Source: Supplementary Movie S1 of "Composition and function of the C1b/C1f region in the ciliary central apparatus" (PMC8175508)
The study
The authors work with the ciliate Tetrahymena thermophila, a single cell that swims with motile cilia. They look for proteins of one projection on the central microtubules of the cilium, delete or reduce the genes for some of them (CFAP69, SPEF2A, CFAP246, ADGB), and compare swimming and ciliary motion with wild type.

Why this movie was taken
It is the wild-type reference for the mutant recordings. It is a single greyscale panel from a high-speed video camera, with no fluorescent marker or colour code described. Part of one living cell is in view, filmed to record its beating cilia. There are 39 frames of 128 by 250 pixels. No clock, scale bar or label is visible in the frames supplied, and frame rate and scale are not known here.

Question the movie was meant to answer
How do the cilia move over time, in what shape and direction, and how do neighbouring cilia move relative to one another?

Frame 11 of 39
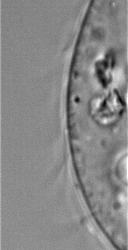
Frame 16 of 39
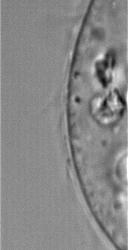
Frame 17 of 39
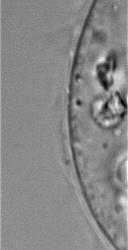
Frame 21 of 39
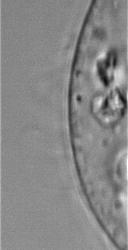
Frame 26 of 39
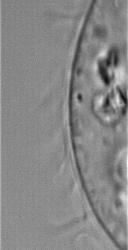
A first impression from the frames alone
Top cilia repeat about every 10 frames while mid-flank cilia repeat about every 15. Seen: a long shaft inclined posteriorly stands near the top in frames 9, 19 and 29, each preceded by a more erect faint shaft about 3 frames earlier (16, 26; another in 36). Each is followed by a folding stub at about the same place (10-12, 21-22, 30-32). Mid-flank cilia stand near perpendicular around 6-7, 21-22 and 35-36. The internal granule is elongated (soft focus) in 9 and 19 but round in 29, so the top rhythm does not simply follow focus. Dots near the top in 3, 18 and 33 also fit a 15-frame rhythm, so two populations may share that stretch. Inference: neighbouring cilia may run at two frequencies near 3:2, from a frequency gradient, a separate group such as oral cilia, or cilia of different rows taking turns in focus. The genotype is not certain, so this need not be a wild-type property.

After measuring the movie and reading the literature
Two beat rhythms along one Tetrahymena flank
In one short movie of a single living cell, cilium shapes near the top of the view come back about every 10 frames (four events) while those on the rest of the flank come back about every 15 (three events), which suggests that not all cilia on this cell kept the same beat.

What is missing comes first. No long recording, no unbroken trace of a single cilium, no second focal plane and no second wild-type cell is available, so the central inference, that two beat frequencies coexist among neighbouring cilia, rests on one cell and a handful of events.

Cilia that share a travelling wave should share a frequency. The first reader saw a shaft near the top recur every 10 frames while mid-flank cilia recurred every 15. After registration and straightening, image similarity near the top peaks at lags 10 and 20, and over the middle and bottom at 15-17. At the top, four erect shafts appear at about frames 6, 16, 26 and 36, with inclined shafts and folded stubs following. On the mid-flank three erect phases are about 15 frames apart. Both occur in the same frames, so timing errors cannot explain the difference, and focus measures carry no 10-frame cycle.

The slow rhythm is secure within this movie (0 of 300 shuffles at s=110-140 and 200-230). The fast one is less so. Its p values, 0.01 and 0.045, do not survive correction for the windows tested; the window that does survive, s=5-25, fits 20 slightly better than 10. Lag-10 similarity nearly vanishes in the second half (0.23 to 0.035), and the stretches between the two zones show no significant period. Away from the cortex, lag 15 is even negative at s=76-108. Alternating 20-frame cilia remain possible. Alternating 15-frame cilia are less likely, since frames 11, 21 and 31 lack a comparable shaft at s=24-32, though frame 21 shows a weak one nearby. The proposed second, 15-frame population at the top is only hinted at.

The split is absent from both other movies long enough to test. Both do show unequal lags along one cell: 20 and 25-26 in CFAP69-KO; 17, 19, 24 and 18 in ADGB-coDel. They are mutants, the correlations are weak, and no shuffled control was run.

The source passages and Fig. 3, the figure of this experiment, give stroke shape but no frequency by position. The nearest paper opened, PMC12517402, reports a wide frequency spread among single cilia of different Tetrahymena cells and a non-significant anterior tendency. What is left as new is seeing two recurrence intervals at once on one cell.

My reading: one or a few faster cilia near the top, about 60% likely, as ordinary variation. Cause, gradient, boundary, 3:2 locking and oral identity are untested.

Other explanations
(a) Two top cilia, each with a 20-frame period, in antiphase (about 15%). For: lag 20 equals or exceeds lag 10 at s=20-36 and the fit prefers 20. Against: shafts and stubs both return about every 10 frames at nearly the same place. This too would be a departure from 15. (b) 15-frame cilia taking turns in focus (about 7%). Predicts equally clear shafts near 11, 21, 31 at s=24-32; none ranks among the nine strongest there, though frame 21 appears weakly at s=32-40; not excluded if they were out of focus. (c) Chance recurrence in few cycles (about 10%): uncorrected p=0.01-0.045, about 0.12-0.18 after correction. (d) Focus, jitter or drift artefact (about 4%): focus measures lack a 10-frame cycle, and shafts are discrete objects; image jitter of about 2.5 frames was corrected but could leave residue. (e) Other, such as a change of rate during the movie (about 4%). Oral or otherwise special cilia is not a separate rival but an identity for the fast cilia: no oral apparatus is visible in view, and it is untested. Two rows at different depths is also compatible.

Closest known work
Nearest opened: PMC12517402. Same: Tetrahymena thermophila, broad beat-frequency spread (21±9 Hz, n=20 cilia on 20 cells), faster fast stroke on the anterior side as a non-significant tendency. Differs: one cilium per cell, so it compares cells. Left as new: two recurrence intervals seen at once on one cell. It cites Soh et al. 2022 for a similar spread; not found in the searches and not read. PMC6208767 (opened): same kind of recording at 200 frames/s; retrieved passages give no frequency by position. PMC7017328 (opened): Stentor oral band has one frequency when coordinated; body cilia intermittent. PMC8964087 (opened): Paramecium, retrieved passages report no regional split. PMC4719566 (opened): no passage on beat frequency or metachrony. PMC9940908 (abstract only): local synchrony across many zebrafish cells.

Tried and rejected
Tile autocorrelation of the unstraightened main movie was dominated by drift and gave best lags of 13-30. Row spectra of the main movie favoured 11-11.5 frames at rows 50-140 (R2 0.36-0.52), against both 10 and 15 by place; discarded because cortex detection failed and the rows included the cell interior and jitter. The first ADGB cortex trace was wrong and was redone. Shaft energy per frame at the top gave no clean rhythm by eye. Bright-dot 15-frame population at the top: weak. Exact 3:2: fits span 10-10.5 (or 20) against 15-17.5.

